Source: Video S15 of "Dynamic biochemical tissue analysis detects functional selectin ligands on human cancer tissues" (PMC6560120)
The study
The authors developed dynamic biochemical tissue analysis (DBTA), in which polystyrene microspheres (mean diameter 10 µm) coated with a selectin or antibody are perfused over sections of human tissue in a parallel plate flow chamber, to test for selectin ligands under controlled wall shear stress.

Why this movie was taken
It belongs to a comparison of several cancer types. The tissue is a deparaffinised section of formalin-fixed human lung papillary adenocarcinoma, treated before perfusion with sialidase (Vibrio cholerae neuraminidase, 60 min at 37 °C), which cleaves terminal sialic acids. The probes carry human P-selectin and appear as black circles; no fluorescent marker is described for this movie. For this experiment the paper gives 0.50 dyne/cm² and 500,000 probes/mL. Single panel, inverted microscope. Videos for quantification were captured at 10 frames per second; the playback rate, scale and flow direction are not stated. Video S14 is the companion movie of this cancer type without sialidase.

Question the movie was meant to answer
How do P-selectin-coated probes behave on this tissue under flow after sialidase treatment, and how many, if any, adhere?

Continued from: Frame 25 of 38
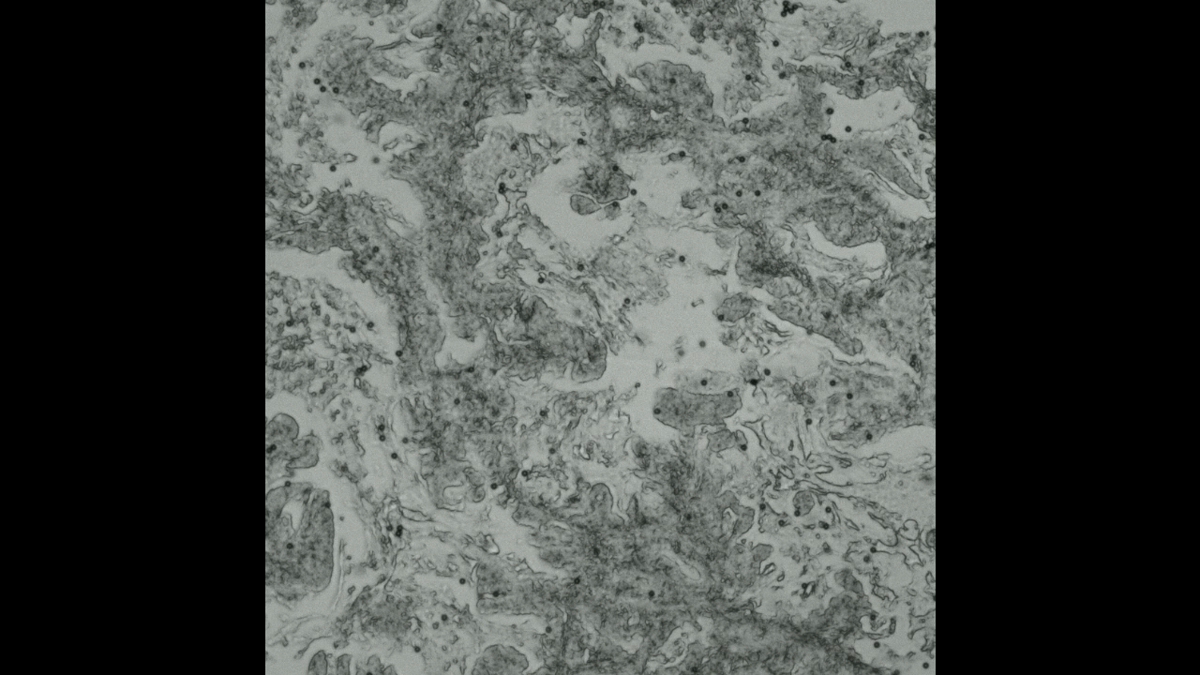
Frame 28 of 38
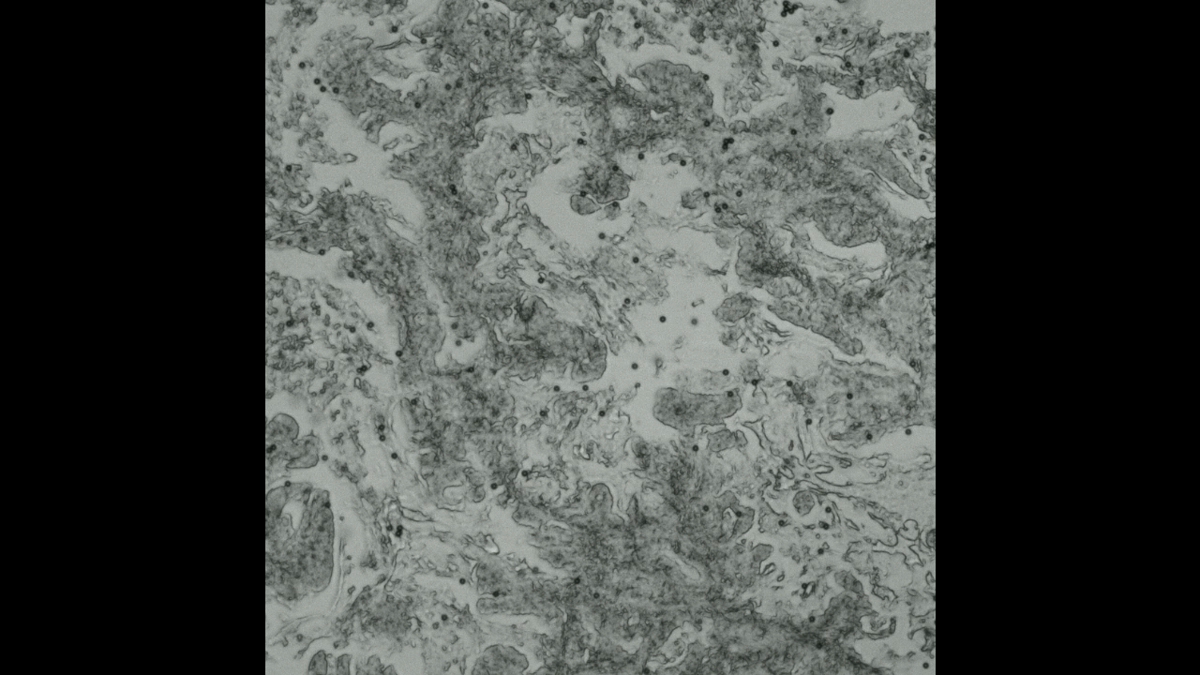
The tissue leaves the trio's latest encounter without a net gain. The sliding single touches, or nearly touches, a trio member along almost the same line; one frame later one probe still occupies that member's place and another lies just downstream, then moves on into the gap. The simplest reading is that the single slipped past without a lasting P-selectin bond, though a swap with the held bead cannot be excluded at this sampling.

The triplet now tests the dense epithelium itself, crossing it at about four to five diameters per frame, still tumbling and without clear braking. Elsewhere, a single passes close to a held stromal probe at a steady two diameters or so. Two probes that briefly look paired simply overtake, at roughly six and ten diameters per frame, so apparent contact need not mean aggregation. The other two trio members and many other held probes stay fixed, so the tissue still shows persistent holding with no clear new capture.

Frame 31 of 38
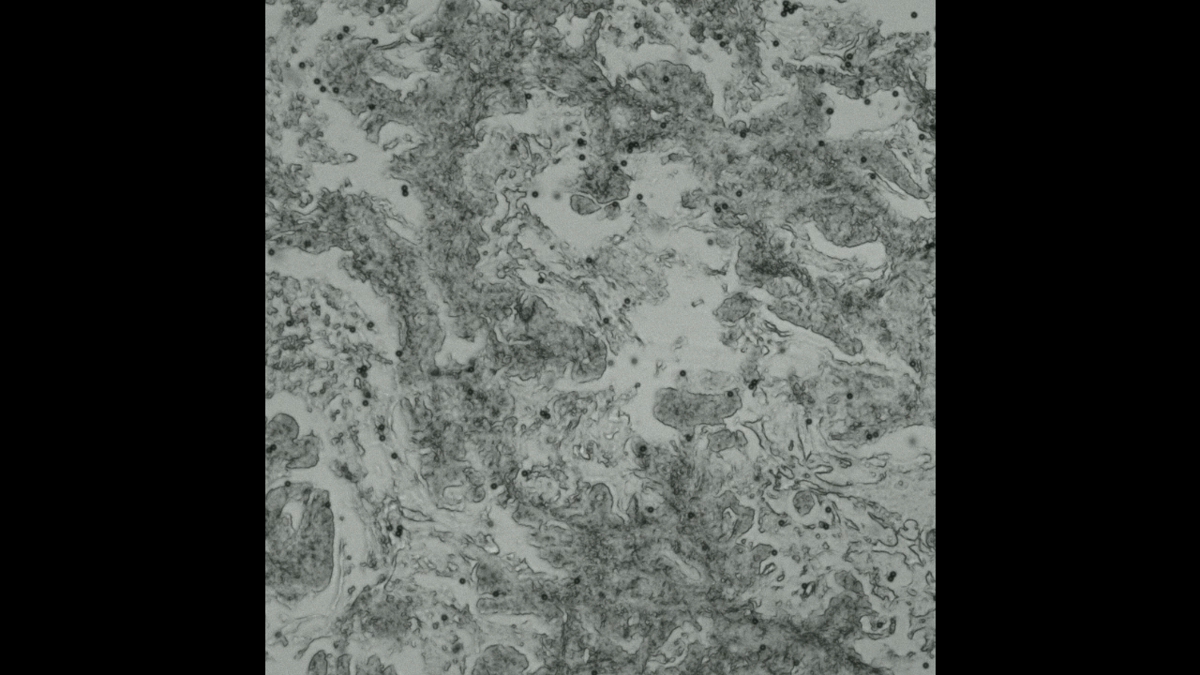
The tissue still holds its fixed probes and shows no confirmed new capture, but several sliding probes have just reached held ones, so the outcome is open. One single slides over fibrous stroma at a little under two diameters per step until it touches or overlaps a held probe; another does the same in stroma below the large epithelial mass, and a third arrives beside the held probe on the small island. None slowed clearly before contact, so long-range drag by P-selectin ligand is not evident. If any stays, bead-to-bead obstruction could be the cause rather than a fresh tissue bond.

Completed encounters argue against ready capture. Another single has already passed the same island probe at about three diameters per frame, and one moving from gap to stroma passes a held probe without slowing. The triplet keeps its faster pace into the gap margin. The trio remains complete, consistent with a pass-by at its last encounter.

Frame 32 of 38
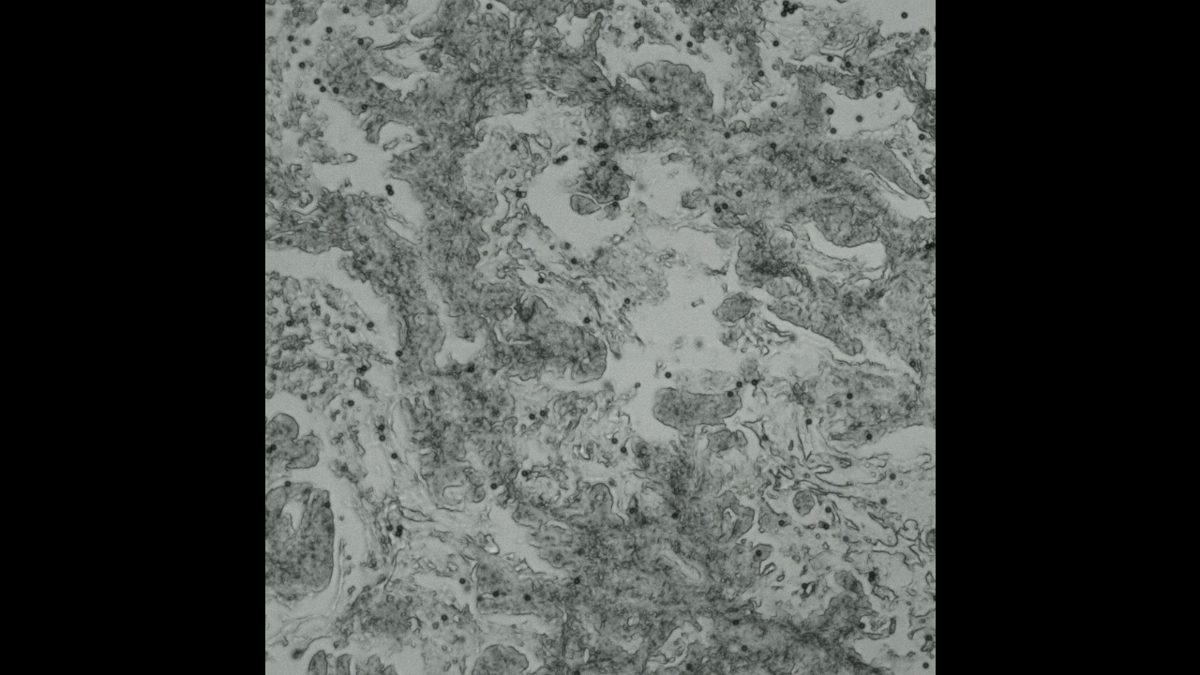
The tissue gains no probe from the three encounters left open: in each, the held probe keeps its place and a single now lies just downstream. In the fibrous stroma and in the stroma below the large epithelial mass, these singles move on by roughly two diameters. The one on the small island moves on by nearly three. Those are ordinary step sizes, so contact with a held probe brought neither a lasting P-selectin bond nor the bead-to-bead obstruction I raised. They were probably passing alongside or above, since a swap would require the held bead to be replaced at exactly its old site three times.

The triplet still advances about four diameters into the tissue edge above the island and nears another held probe, with that outcome open. The slower doublet drifts on through its gap, and the trio is unchanged. Repeated close passes without capture fit sparse accessible ligand after sialidase, but cannot identify what holds the fixed minority.

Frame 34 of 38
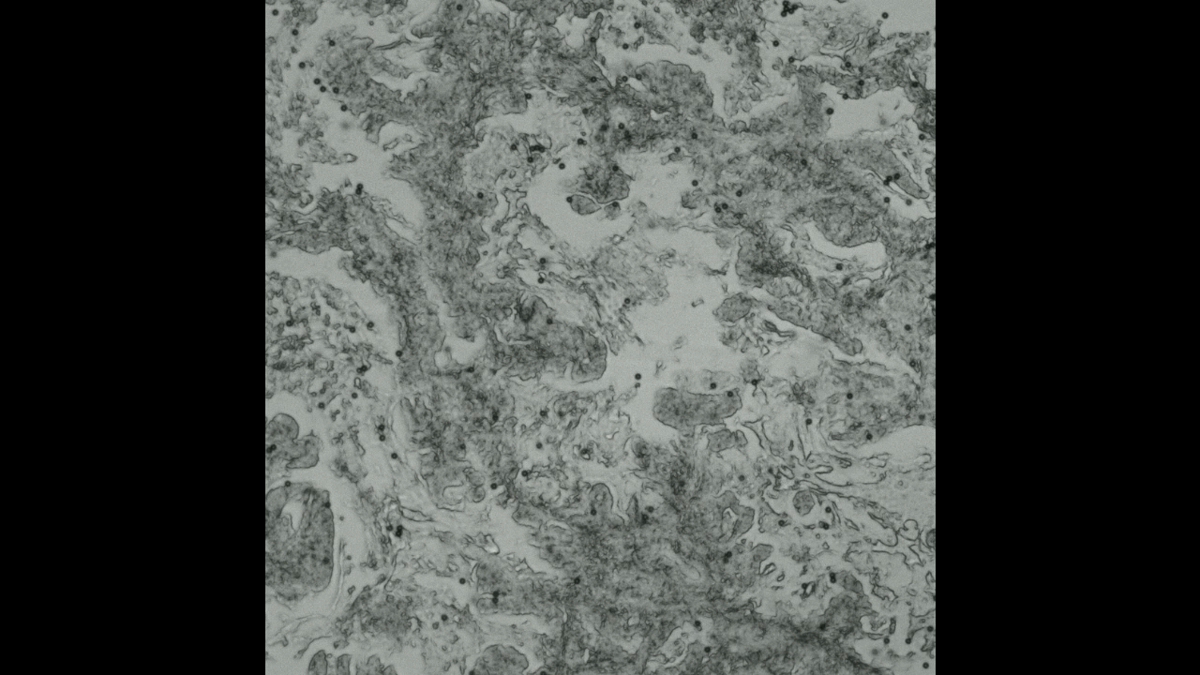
The tissue again fails to catch the probe cluster with the most chances to bind. The triplet passes the held probe at the gap edge, which was the open encounter, and continues onto the next tissue at about four to five diameters per frame with no clear slowing; the held probe does not move. Three beads should form P-selectin bonds more easily than one, so the triplet probably rides largely above reachable ligand, or meets too little ligand to brake it. It is now closing on another held probe.

Lower travellers give similar results. On the large island a single slips past a held probe at a steady two diameters or so per frame, and another crosses the dense epithelium at nearly three without pausing. The single that left the small island keeps its pace over the gap.

The trio is unchanged. A single has just come alongside a stationary object in the central gap, so whether it stops is unresolved. I see no confirmed capture or release.

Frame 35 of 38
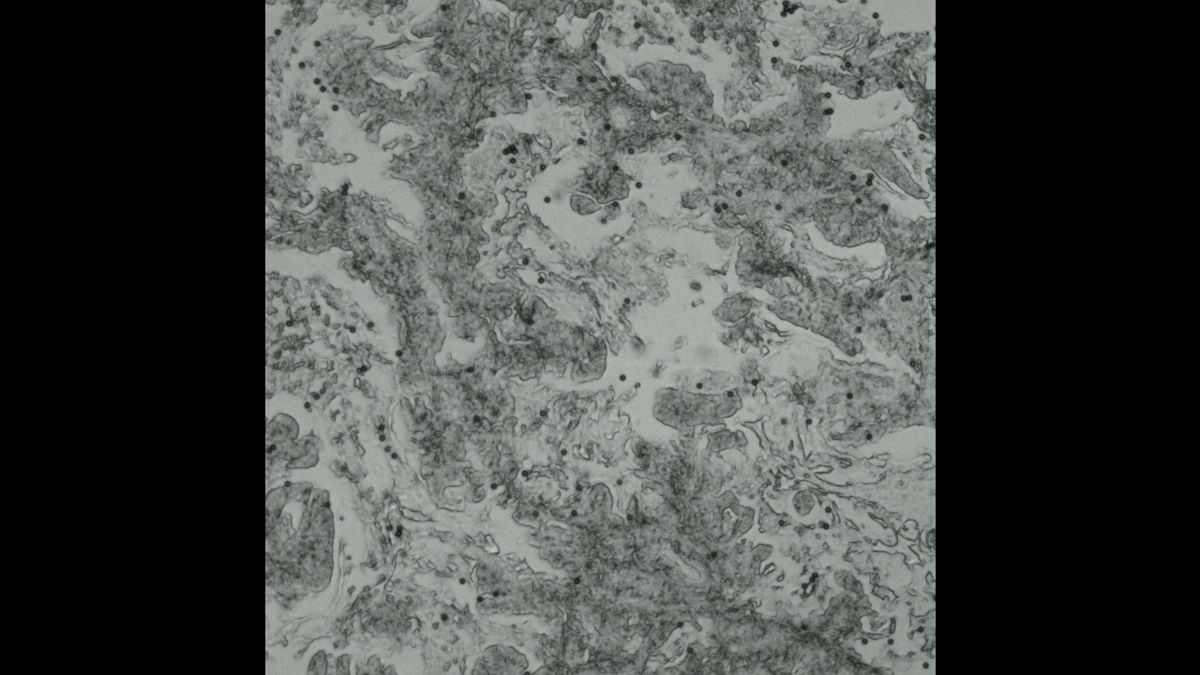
The tissue fails another capture test. The single that had come alongside the stationary object in the central gap slides on by about two diameters while the object stays put. It therefore met neither a lasting bond nor obstruction, although over bare substrate it says little about tissue ligand.

The triplet advances about four diameters over the stroma and now touches or overlaps the next held probe. Until it moves on or stays, this four-bead clump should not be counted as P-selectin adhesion. The slower doublet has crossed its gap at about two diameters per step and reached the downstream tissue margin, a new chance for contact that is also unresolved.

Singles still leave tissue freely: one slides off the large island's downstream lobe by about three diameters while held probes there stay fixed, and another crosses dense epithelium at about two. The trio is unchanged as a new single approaches. Low capture alongside a persistent held minority remains compatible with sparse, patchy ligand after sialidase.

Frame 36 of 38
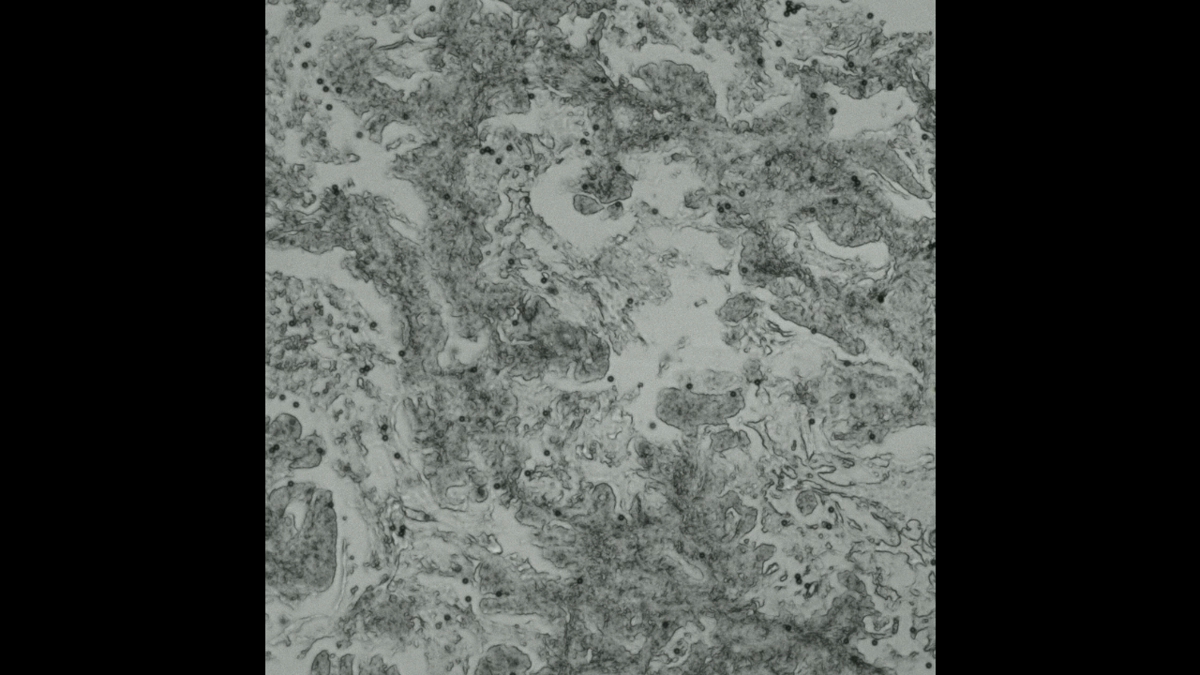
The tissue loses one of its held probes as the triplet sweeps through the four-bead clump. That probe had kept its exact stromal site from the first frame until the triplet reached it. Now the triplet has slid about four diameters onward, and a single probe is left about one diameter downstream of the old site, which is empty once a slight shift of the whole field is allowed for. The simplest reading is that the collision knocked it free, so its anchorage, whether a few P-selectin bonds or nonspecific contact, withstood steady flow but not a blow. The triplet itself was neither captured nor stopped.

The doublet that had reached a tissue margin, if I have matched it correctly, moves inward by about two diameters, turning without a pause. A single over dense epithelium also keeps about two diameters, whereas another runs roughly seven from the gap onto the small tissue fragment, where two held probes stay put. That contrast probably reflects height in the flow more than ligand density.

The trio remains fixed. Sparse accessible ligand after sialidase still fits, with the held minority's attachment unidentified.

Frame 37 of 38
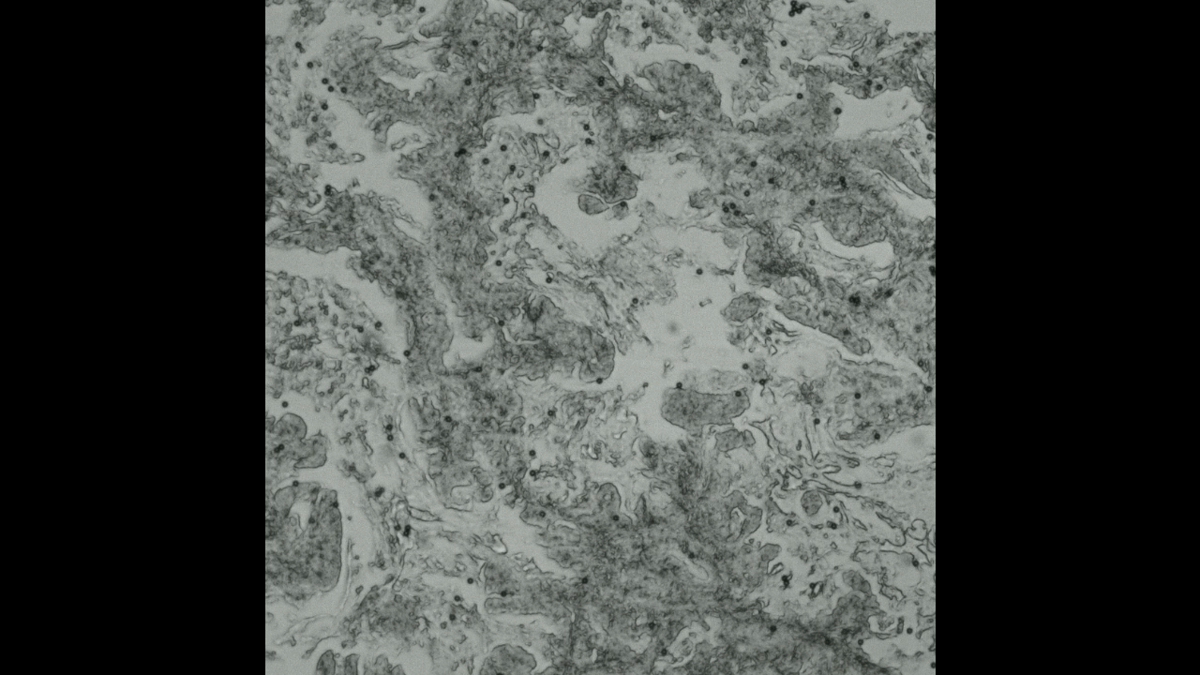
The tissue does not recapture the probe that the triplet struck. It slides another one to two diameters downstream over the stroma, more slowly than the travellers around it, which cover about two and a half or more. It had been fixed for most of the movie, so this is a real release rather than a slow traveller misread as held. Brief contacts with remaining P-selectin ligand could explain its slow pace, as could rolling low over rough matrix. Elsewhere, held probes shift only together with the tissue, as the whole field moves slightly.

The triplet runs from stroma onto dense epithelium at about four diameters, still unbraked. A single crosses the dense lobe at nearly three, and another reaches the lobe's margin from the gap at a little over two, so neither clearly arrests. A fast single leaves the small fragment, where two held probes remain. A probe now lies beside the trio after covering about twelve diameters in one step, so it is probably passing well above the surface. New capture is still not seen, consistent with sparse accessible ligand after sialidase.

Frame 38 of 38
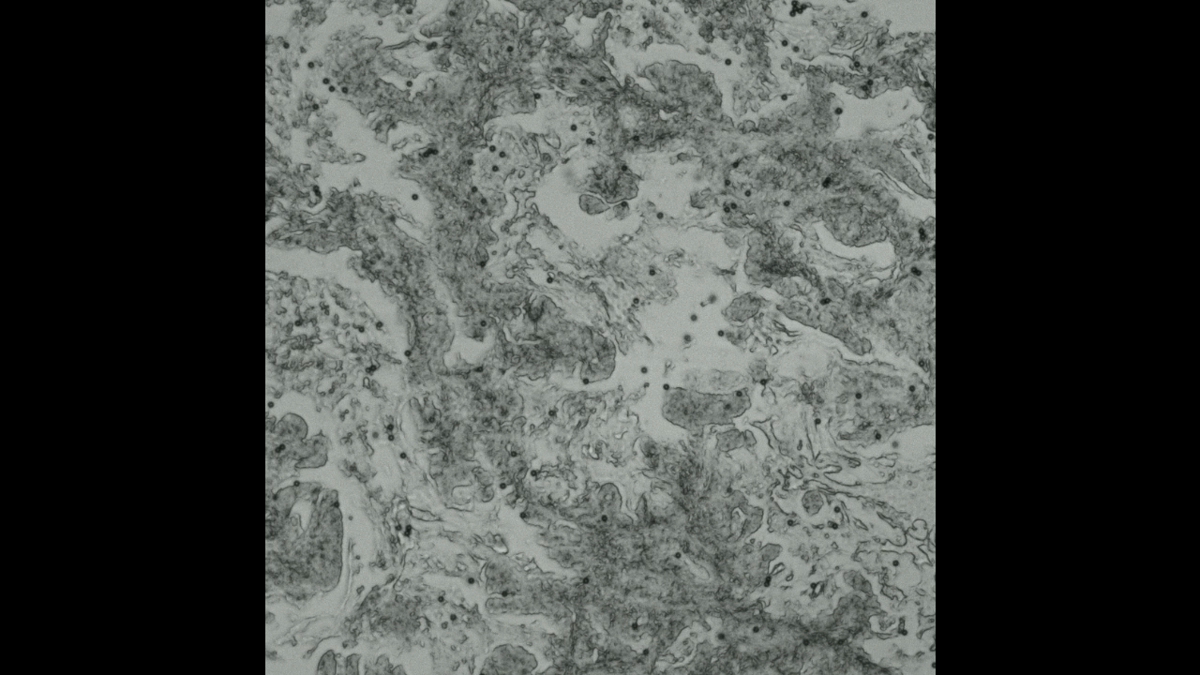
The tissue ends the movie gripping nearly all of its fixed minority while the rest travel on without clear capture. In the central stroma, six nearby probes move together toward the dense epithelium, with steps from under two to roughly eight diameters, and none stops. Such a spread over one patch fits different heights in the flow better than graded P-selectin braking. The triplet crosses the epithelium at about four and a half diameters, and a single slides from its edge into the gap at about two and a half.

The probe knocked loose by the triplet is the slow member of that stromal group. It advances another one to two diameters and does not stick again, so the tissue along its path offers no lasting hold. Other stromal probes stay fixed. The probe that lay beside the trio has gone, probably carried some twelve diameters out over the gap, and the trio is unchanged, so that encounter also ended without capture.

Overall, persistent holding with one collision-linked release and no confirmed new arrest fits sparse accessible ligand after sialidase. Comparison with untreated tissue must show whether sialic acid loss lowered capture, and a blocking control whether P-selectin holds the minority.

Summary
The section is fixed and dead, so its contribution is preserved surface chemistry: any ligands displayed by tumour epithelium, stroma and matrix meet P-selectin on flowing beads. If frames are 0.1 s apart, the movie spans about 3.7 s. From frames 1 to 3 (0–0.2 s) the probes form two populations. A fixed minority, including a trio on the epithelium, keeps its tissue sites through frame 38, apart from a small shift of the whole field at the end. The others are carried downstream, mostly at two to five diameters per frame and occasionally about twelve.

Travellers crossed epithelium, stroma and gaps without consistent braking. A doublet kept its pace on leaving tissue and crossing an island (frames 13–23, about 1.2–2.2 s). A triplet crossed epithelium and stroma unchecked (frames 25–38, about 2.4–3.7 s). Three singles met held probes at frame 31 and moved on at frame 32. One stromal doublet crept at about one diameter per frame until frame 8, then regained normal pace. One held stromal probe kept its site until the triplet reached it at frame 35, then moved off slowly over frames 36–38, the only clear release. Sparse accessible ligand after sialidase would explain this, helped by some beads travelling above its reach.

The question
Most moving probes slide past without clear rolling or arrest, as the encounters in frames 18–23, 31–32 and 34–36 show. A minority adheres or lodges: I count roughly 50 to 60 persistent bead-like objects. A few may be tissue particles, and some sit over or beside gaps. They were already present at frame 1, so their capture was not seen. No new arrest was confirmed, and the trio's last encounter ended in a pass-by.

The untreated companion, movie S14, shows what was lost. Closely matching tissue, probably a neighbouring section, carries several hundred adherent probes, about five to six times as many. Many others there roll slowly, at about one diameter per frame or less, a speed class almost absent after sialidase. Freely flowing probes are comparable in number, so low delivery is an unlikely explanation. The paper's legend likewise reports significantly fewer adherent probes after sialidase. Most adhesion on this tissue therefore appears to need sialic acid; whether P-selectin holds the residual minority is untested here.

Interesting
Sialidase seems to remove rolling as well as lowering the count: the treated tissue leaves probes almost all either free or fixed. The fixed remainder may hang on by something other than the ligand that supports rolling. P-selectin can bind heparan sulfate, sulfated glycolipids and chondroitin or dermatan sulfate (PMC3218947), but nonspecific sticking is equally possible. Confidence is moderate in the contrast, low in mechanism. Test with P-selectin blocking, calcium chelation, glycosaminoglycan digestion and isotype-coated beads on sialidase-treated tissue.

Held probes look patchy: many lie in cell-rich stroma or along tissue margins, and few over the large lower epithelium. Resident leukocytes or sulfated matrix might supply residual ligand, though roughness could trap beads. Confidence is low to moderate. Test with CD45 and PSGL-1 staining of the same section.

A passing triplet apparently knocked a held probe loose, and it did not stick again. Its hold resisted steady drag but not collision, so some fixed probes may be weakly anchored. Confidence in the release is high, in collision as its cause moderate, from one event. Test with stepped shear and lower probe concentrations.

The triplet outpaced many singles and never clearly slowed, despite more possible contacts. Clusters may reach into faster fluid, so bead height could limit ligand testing. Confidence is moderate, from one triplet. Test by tracking bead height over bare, untreated and treated surfaces.

